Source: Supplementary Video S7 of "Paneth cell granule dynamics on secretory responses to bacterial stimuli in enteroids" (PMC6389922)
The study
The authors grow enteroids, closed 3D cultures of mouse (C57BL/6) small intestinal epithelium with crypt-like projections around a central lumen. They image Paneth cells, which lie at the base of these projections and hold granules about 1 µm wide, and test stimuli given in the medium or injected into the lumen.

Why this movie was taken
To follow the same Paneth cell after stimulation. Enteroids received 1 µM carbamyl choline (CCh, a cholinergic agonist known to trigger Paneth cell secretion) in the medium for 10 min, then it was washed out. Single-panel greyscale confocal DIC, no fluorescent marker; granules are recognised by contrast. A white arrowhead marks the followed cell. Stacks (1 µm steps) were taken every 15 min for about 21 h, and the in-focus plane was chosen at each time, so the focal plane may shift. The clock is h:mm:ss; zero is just after washout. Usable frames run from 01:00:00 to 20:30:00. Scale bar 20 µm.

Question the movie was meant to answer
What happens to the granules of the marked Paneth cell in the hours after CCh is removed, and when and where in the cell?

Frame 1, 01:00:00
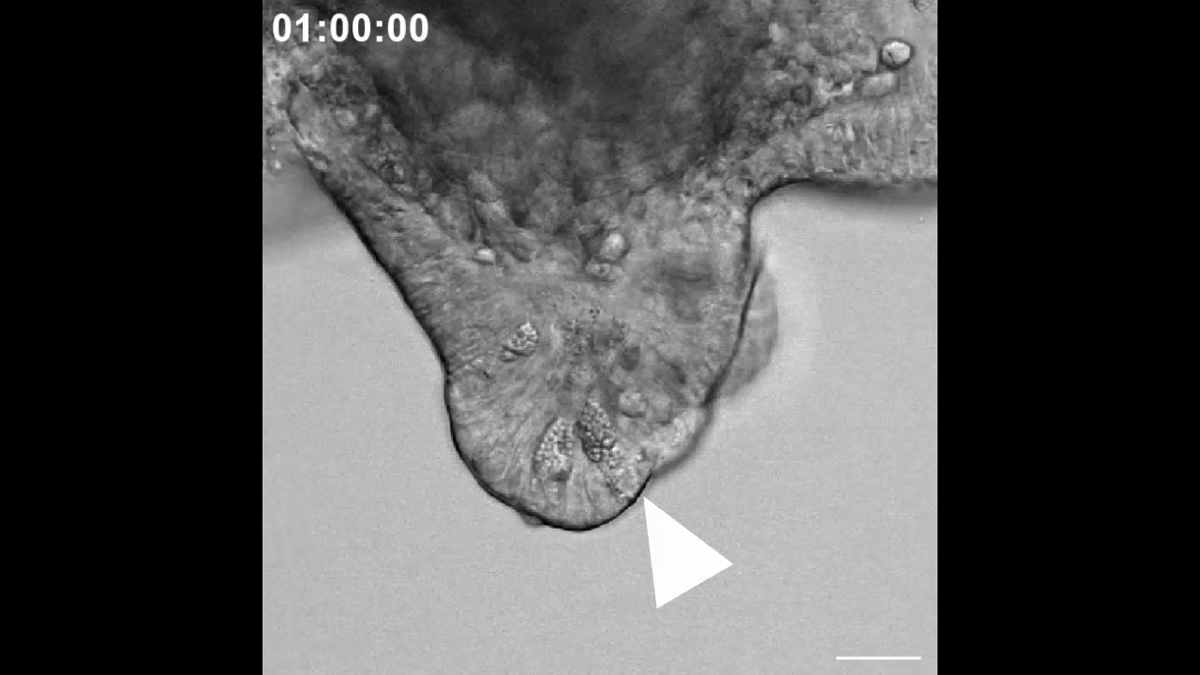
The bud is a crypt-like epithelium, one layer of columnar cells whose basal surfaces form the smooth outer edge and whose apical ends converge on the lumen. Paneth cells sit among the other crypt-base cells. In Paneth cells generally, antimicrobial proteins such as α-defensins and lysozyme are made in the basal ER, packaged in the Golgi and stored as dense granules beneath the apical membrane. Cholinergic agonists act through muscarinic receptors, raising calcium and driving granule exocytosis into the lumen. The experiment asks whether a Paneth cell that has been stimulated can rebuild this store, or whether the cell is lost or replaced.

One hour after CCh washout, the marked cell still holds granules: a refractile cluster tapers toward the lumen, and finer granular texture trails back toward its basal side near the arrowhead. A neighbouring Paneth cell at the base is also well filled, and another granule cluster lies higher in the wall. Secretion has therefore not left this cell empty, or some refilling has already occurred. With no pre-stimulus frame, I cannot tell how much was released. The continuous bud outline and orderly radial cells suggest that the epithelium is intact, so this frame is the baseline for recovery.

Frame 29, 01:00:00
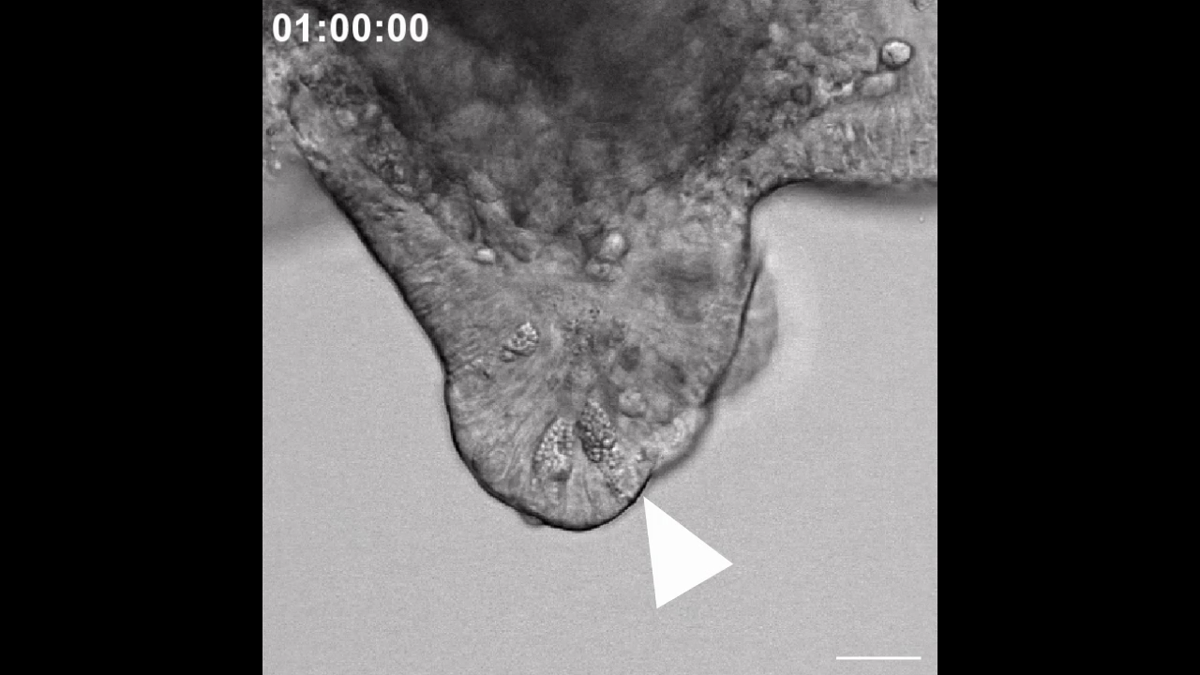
The marked Paneth cell has not visibly changed, and no biological time has passed: the clock still reads 01:00:00, and granules, neighbouring cells and the bud outline all match the previous view. The movie is holding on a single time point, so this stillness does not show that the cell has stopped secreting or that its store is stable.

The comparison for later hours remains the marked cell's granule pattern, with a dense cluster narrowing toward the lumen and a sparser trail reaching back toward the basal side. If the cell rebuilds its store, I would expect granules to accumulate and pack the apical cytoplasm over hours, since new cargo must pass through the ER and Golgi. That is a prediction, not something seen yet.

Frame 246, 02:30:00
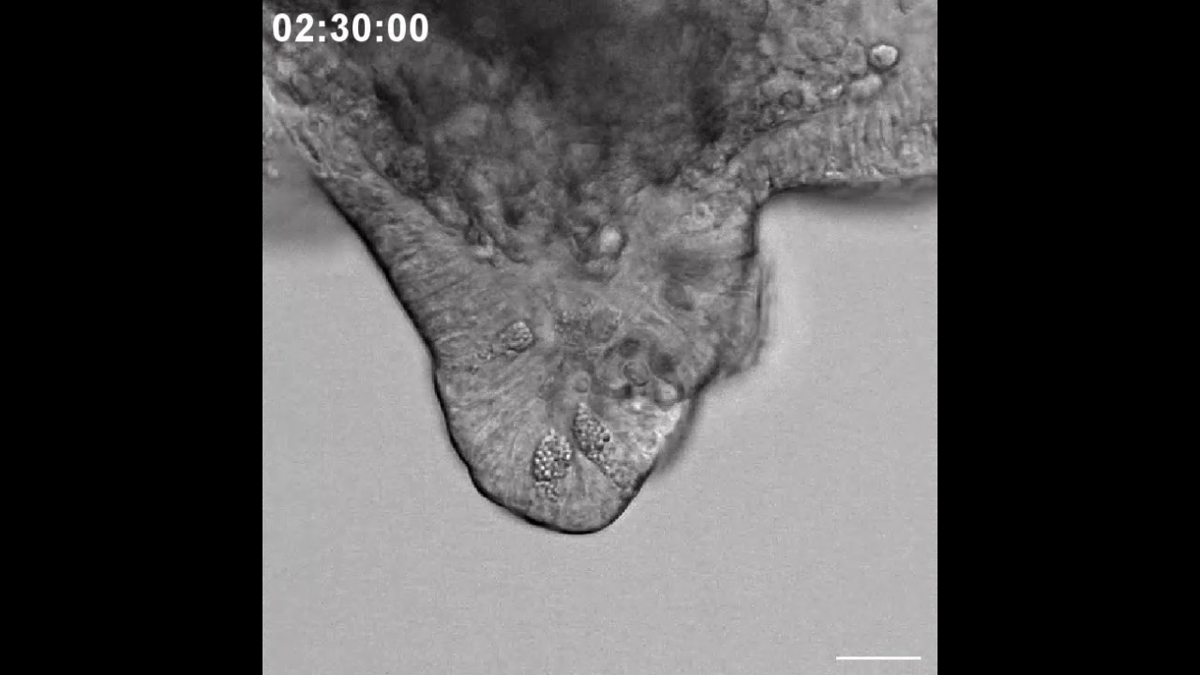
The marked Paneth cell keeps most of its store through this interval, with no sign of either a second large discharge or rapid refilling. Its granules stay packed in a tapered apical cluster of about the same length, and a thin trail still reaches toward the basal side. The trail's coarseness varies between time points without a trend, so it could reflect granules moving or the chosen focal plane. New granules may be forming there, but 90 minutes shows no net gain. The neighbouring Paneth cell looks more sharply granular than at the start, but much of that appears early and may be focus, so I would not call it refilling.

The flank beside the marked cell changes more. Rounded bodies are already faintly visible there in the first two time points, and from 01:45 to 02:30 smooth spheres about 6 µm across sit in and beside a rounded, dark-edged area. A pocket of lumen holding shed or dying cells would look like this, though the area may simply be coming into focus. The bud tip tapers. The marked cell itself remains anchored in the wall, which argues against its early loss.

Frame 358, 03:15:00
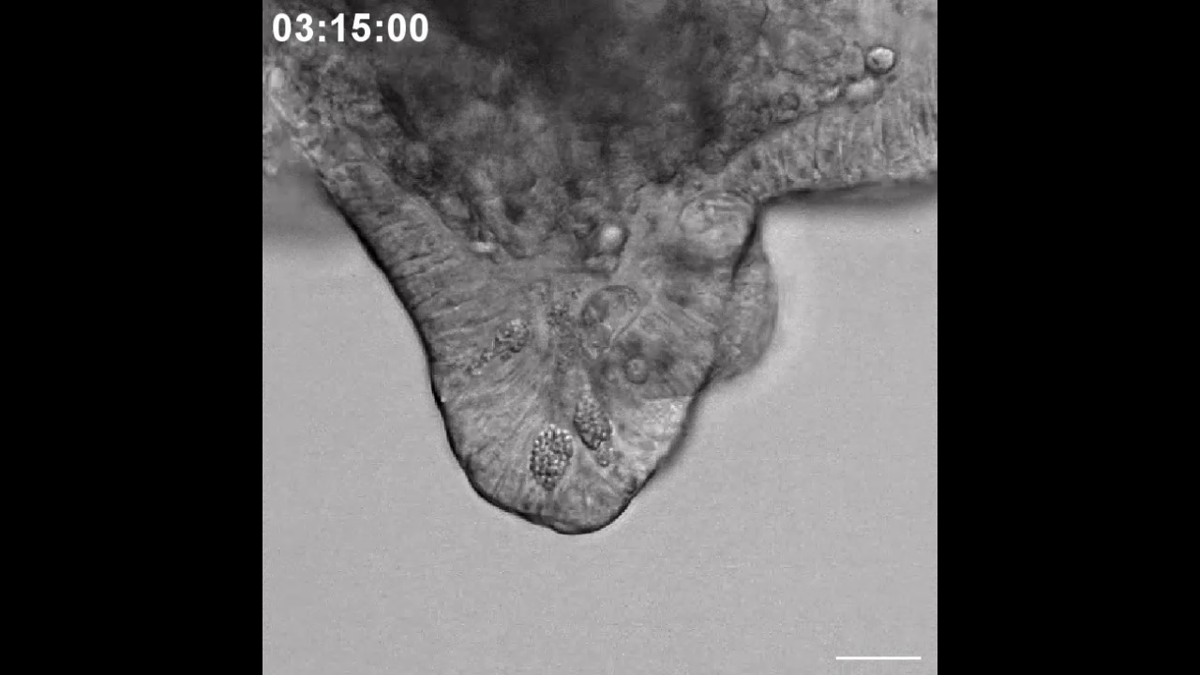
The marked Paneth cell still holds its store three hours after washout, without clear refilling or a second large discharge. Its apical granule cluster stays similar in size. The fine trail reaching the basal edge at 02:30 and 02:45 is lost by 03:00, leaving a short group of granules just below the cluster. Granules may have moved apically to join the main pool, but a shift in the chosen plane could hide the trail just as well. The neighbouring Paneth cell's granules now form one compact oval, while those of the Paneth cell higher in the wall string out basally, so the three cells show no shared trend.

The flank keeps changing: a round body about 12 to 14 µm across appears near the lumen at 02:45 and is still partly outlined at 03:15, when another becomes distinct higher up. Bodies of that size could be crypt cells rounding apically for mitosis, as they do in other intestinal organoids [PMC5702049], though no chromosomes or division are visible. The smaller spheres, about 6 µm, are a separate case; one persists here, and shed or dying cells still suit them better. The bud base remains intact.

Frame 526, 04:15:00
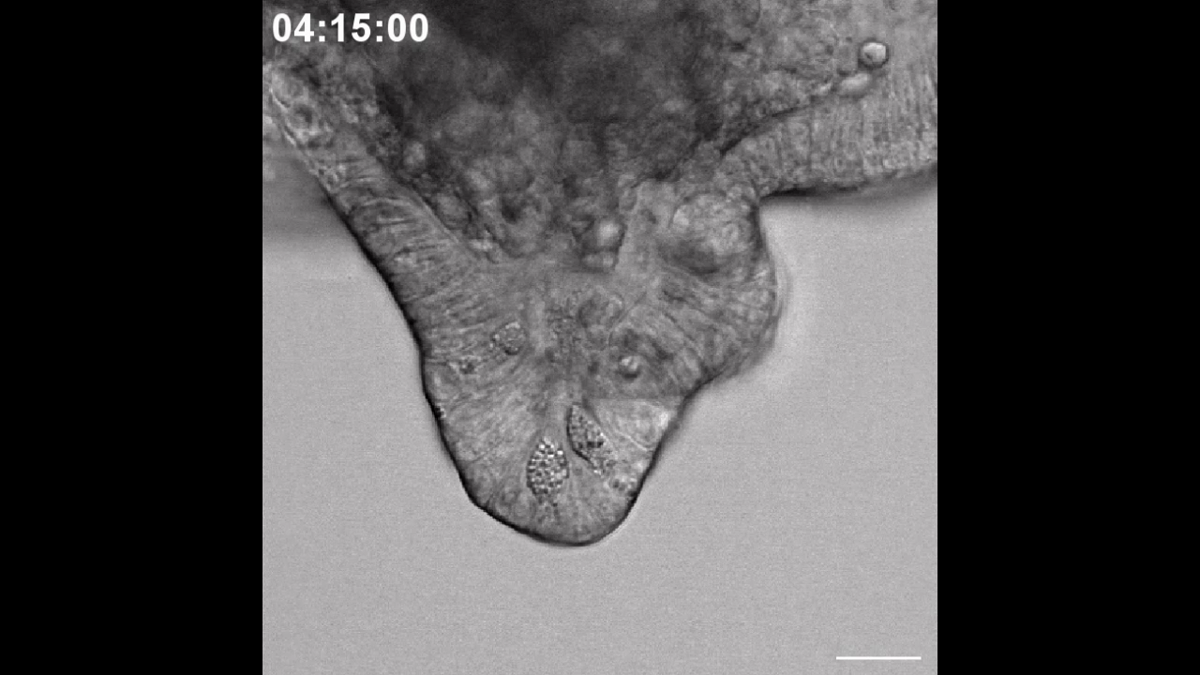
The marked Paneth cell regains granules on its basal side while keeping its apical store, the first pattern here that would fit refilling. Scattered granules reappear below the cluster by 03:30, spread toward the basal edge by 04:00 and are still there at 04:15, while the tapered cluster keeps about the same size. New granules leaving the Golgi before moving apically could produce this; so could older granules dispersing basally. The plane clearly shifted at 03:30, when the side bulge joined the bud outline, so that first reappearance may be optical, as may the earlier loss I tentatively read as apical movement.

The Paneth cell higher in the wall now has a rounded apical cluster and a separate basal group. The base neighbour's oval store only fluctuates, so synchronous recovery is not evident.

The large round body beside the lumen loses its distinct outline by 03:30. Mitotic exit is possible, but no daughter cells are identifiable, and the plane shift could explain it.

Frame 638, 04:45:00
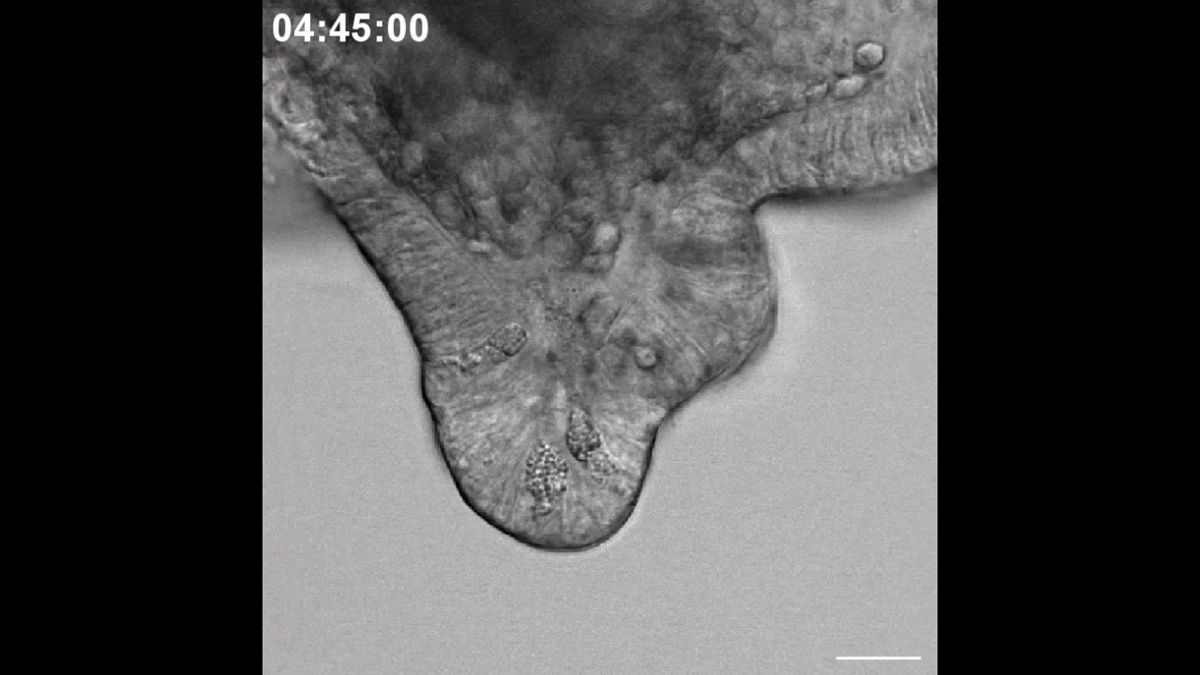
The marked Paneth cell now keeps its granules in two pools, an apical store and a separate basal group. At 04:15 a loose trail ran from the tapered cluster toward the basal edge. By 04:30 many of these granules form a rounded group just beneath the cluster, and the outermost ones fade by 04:45, leaving a fine-grained patch. New granules gathering before joining the store would fit, but no granule can be followed apically, and the cluster itself stays about 14 µm long without becoming fuller.

Both neighbours also extend granules basally. The base cell's oval store grows a distinct tail, and the higher cell's two groups become linked by a trail. This weakens my earlier view that the cells share no trend, and could mean parallel rebuilding after CCh. However, a large pale cell on the flank disappears by 04:30 as the neck tightens, so a plane change could contribute to all of this.

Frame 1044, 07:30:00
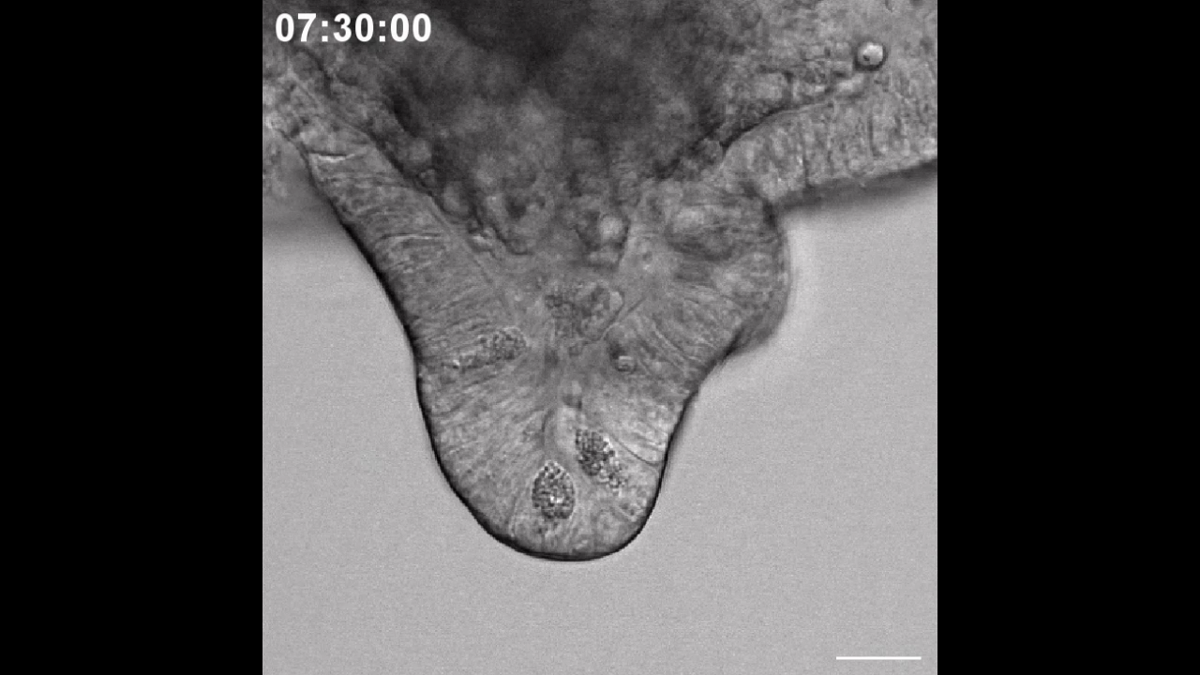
The marked Paneth cell now holds its granules in one continuous store rather than two pools. At 04:45 a compact apical cluster sat above a faint basal patch. The basal group sharpens and closes up against the cluster by 05:30, the border between them fades from about 06:30, and at 07:30 a coarse column tapers toward the basal side. The total span, about 17 µm, is no longer than before, so the store has become more continuous without a proven net gain. New granules moving up from the Golgi would fit, as would older granules redistributing; 07:00 looks looser, so focus contributes.

A smooth round body about 4 to 5 µm across becomes clear in the lumen just above the marked apex from 07:15. Secreted material or a shed fragment could look like this, but the store beside it shows no matching loss.

The higher Paneth cell's groups also merge, by 05:45, into a lasting band. The base neighbour's tail shrinks, returns at 06:15 and is gone by 07:30, which weakens my suggestion of parallel rebuilding.

Large, clear rounded cells appear briefly among the crypt cells, beside the base neighbour at 05:15 and on the same flank at 06:30. These could be mitoses, though no division is resolved. The bud tip advances by about 3 µm and the side notch smooths, so the epithelium is probably still growing.

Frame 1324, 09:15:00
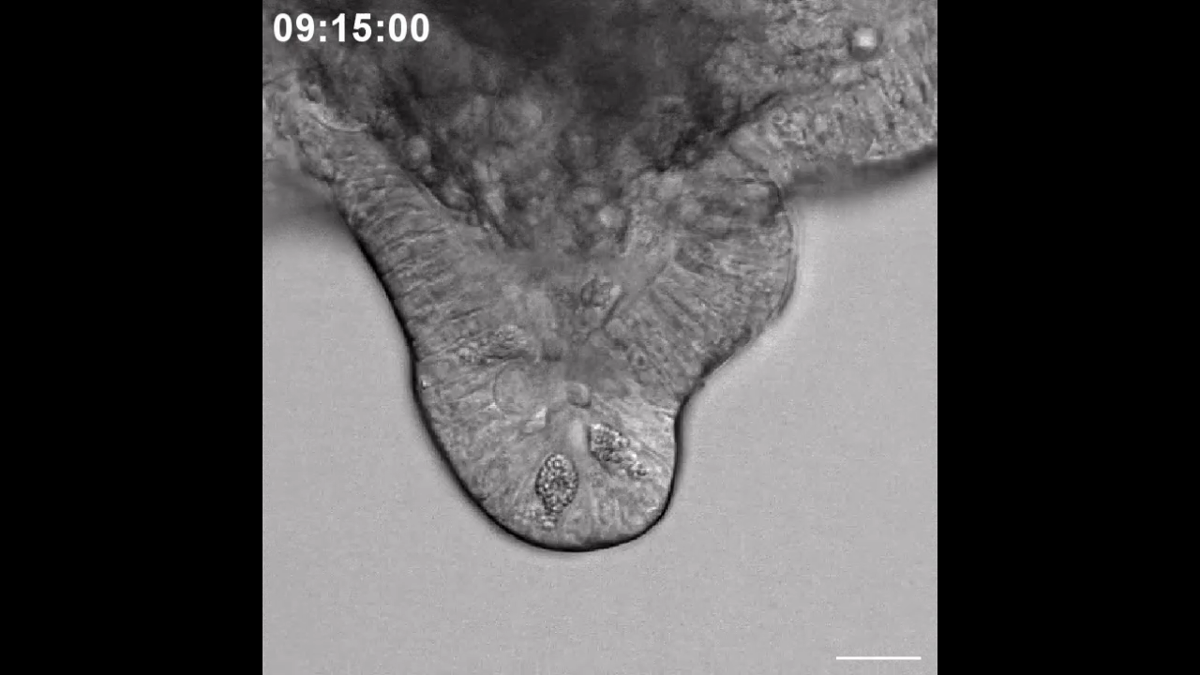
The marked Paneth cell again separates its continuous store into a broad apical pool and a narrower basal tail. Granules trail basally by 08:00 to 08:15, the two parts are clearly set apart at 08:30 to 08:45, and at 09:15 a line of coarse granules leads from the pool toward the basal edge. The overall span is about 18 µm and the in-plane area about 100 µm², close to 07:30, so net refilling remains unproven. New granules entering from the Golgi side would fit, as would redistribution of older ones. The merged column at 07:30 was therefore not a stable endpoint.

The base neighbour regains a basal tail at 08:15 and keeps it through 09:15, partly reviving the idea of parallel rebuilding, although a plane change could reveal both tails together. The higher cell's store looks looser. Between these two neighbours, a small pale wedge bordering the lumen stands out from 08:15, with faint grains below it at some time points; it may be the apex of another secretory cell.

A clear rounded cell about 11 µm across stands out near the lumen on the higher cell's flank at 09:15 but not at 09:00, possibly in mitosis. The side notch deepens and the tip retracts about 2 µm, so my earlier inference of bud growth was premature.

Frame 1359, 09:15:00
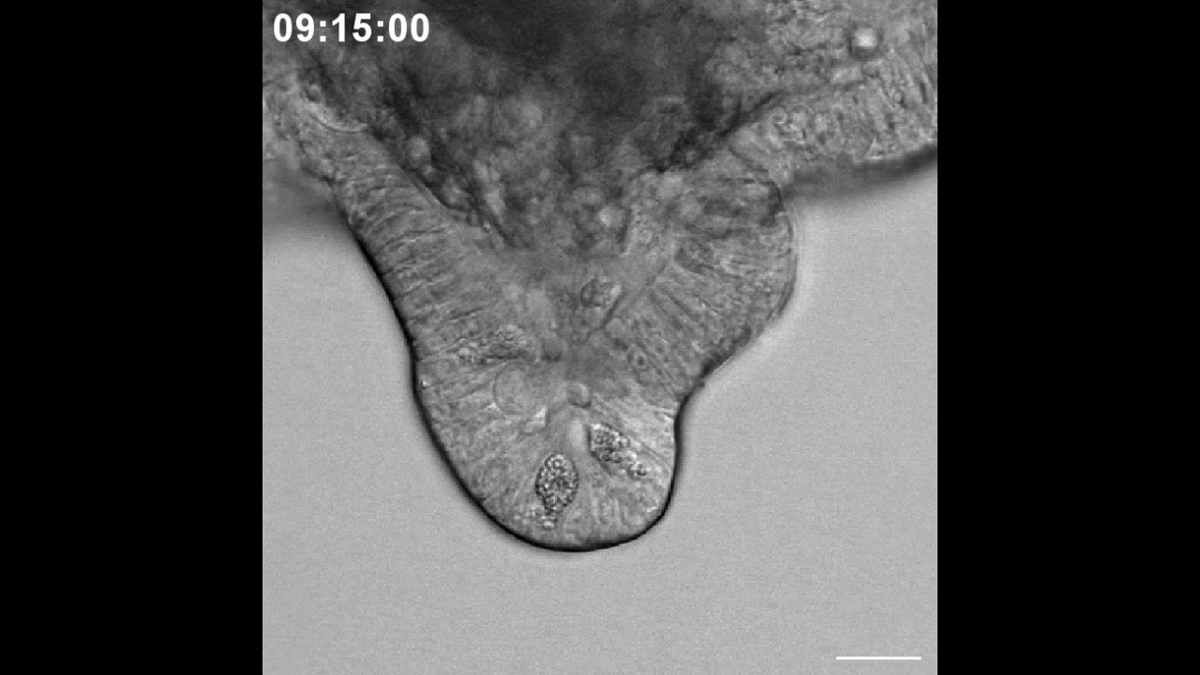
The marked Paneth cell shows no new behaviour, because the movie is holding on a single time point: the clock stays at 09:15:00, and its broad apical granule pool and coarse basal tail are unchanged. The base neighbour's oval store and tail, the higher cell's looser band and the bud outline also match. This stillness therefore does not show that secretion or granule movement has paused, and the large rounded cell beside the lumen cannot be judged as persisting or dividing.

The hold does help in reading the tail. Its granules stay equally distinct throughout, so they are real structure in this plane rather than image noise, although a single plane cannot show whether they are newly made or displaced older granules. If they are new cargo, I would expect later time points to show the apical pool enlarging while the basal supply continues; simple redistribution should leave the total similar.

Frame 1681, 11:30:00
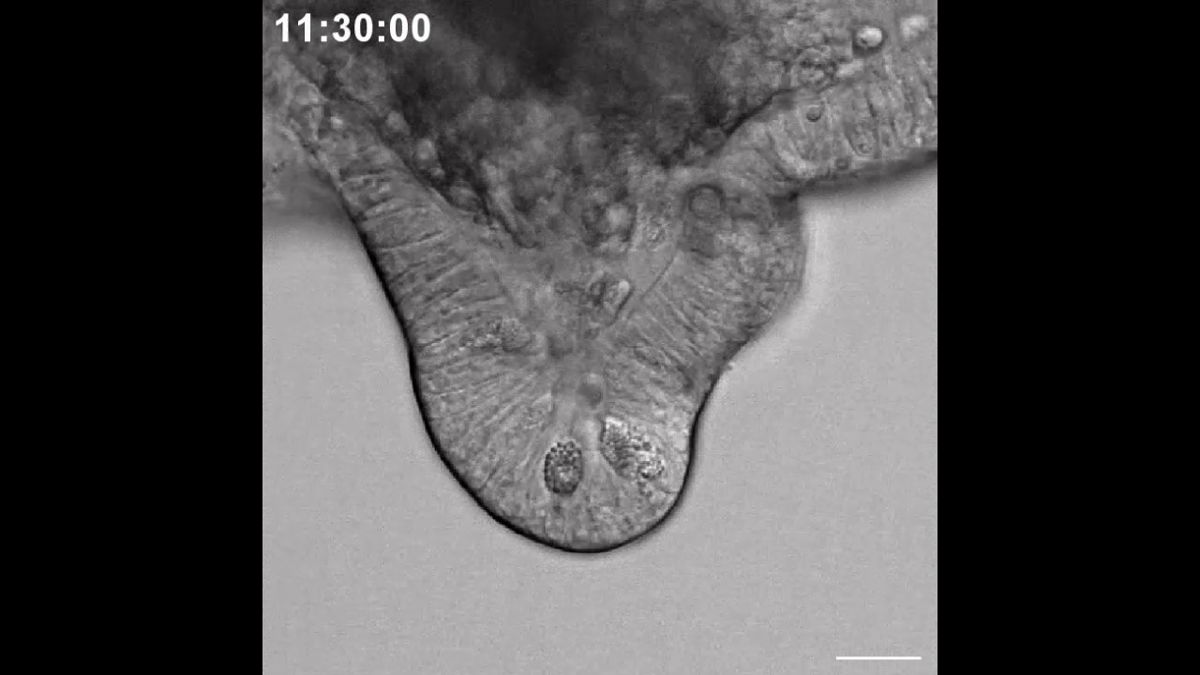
The marked Paneth cell now shows its strongest sign yet of refilling, as its granule store widens on the basal side while the apical pool remains. The narrow tail of 09:15 becomes a broader basal group by 09:45 to 10:00. By 11:30 coarse granules fill a wide, continuous store about 20 µm long, against about 18 µm at 09:15, though no longer than the cluster plus trail at 01:00. This fits my prediction for new cargo, probably leaving the Golgi and accumulating before it packs apically. The gain is not steady: the store looks smaller and looser at 11:00, so some of the final enlargement may be focus, and older granules spreading out is not excluded.

The base neighbour does the opposite, losing its tail gradually until only a compact oval remains by 11:30. The higher cell's band also shortens toward the lumen. Any rebuilding is therefore not synchronous.

The large rounded cell near the lumen is gone by 09:30. It stood out at only one time point, which makes passage through the focal plane at least as likely as a mitosis, and no daughters are resolved.

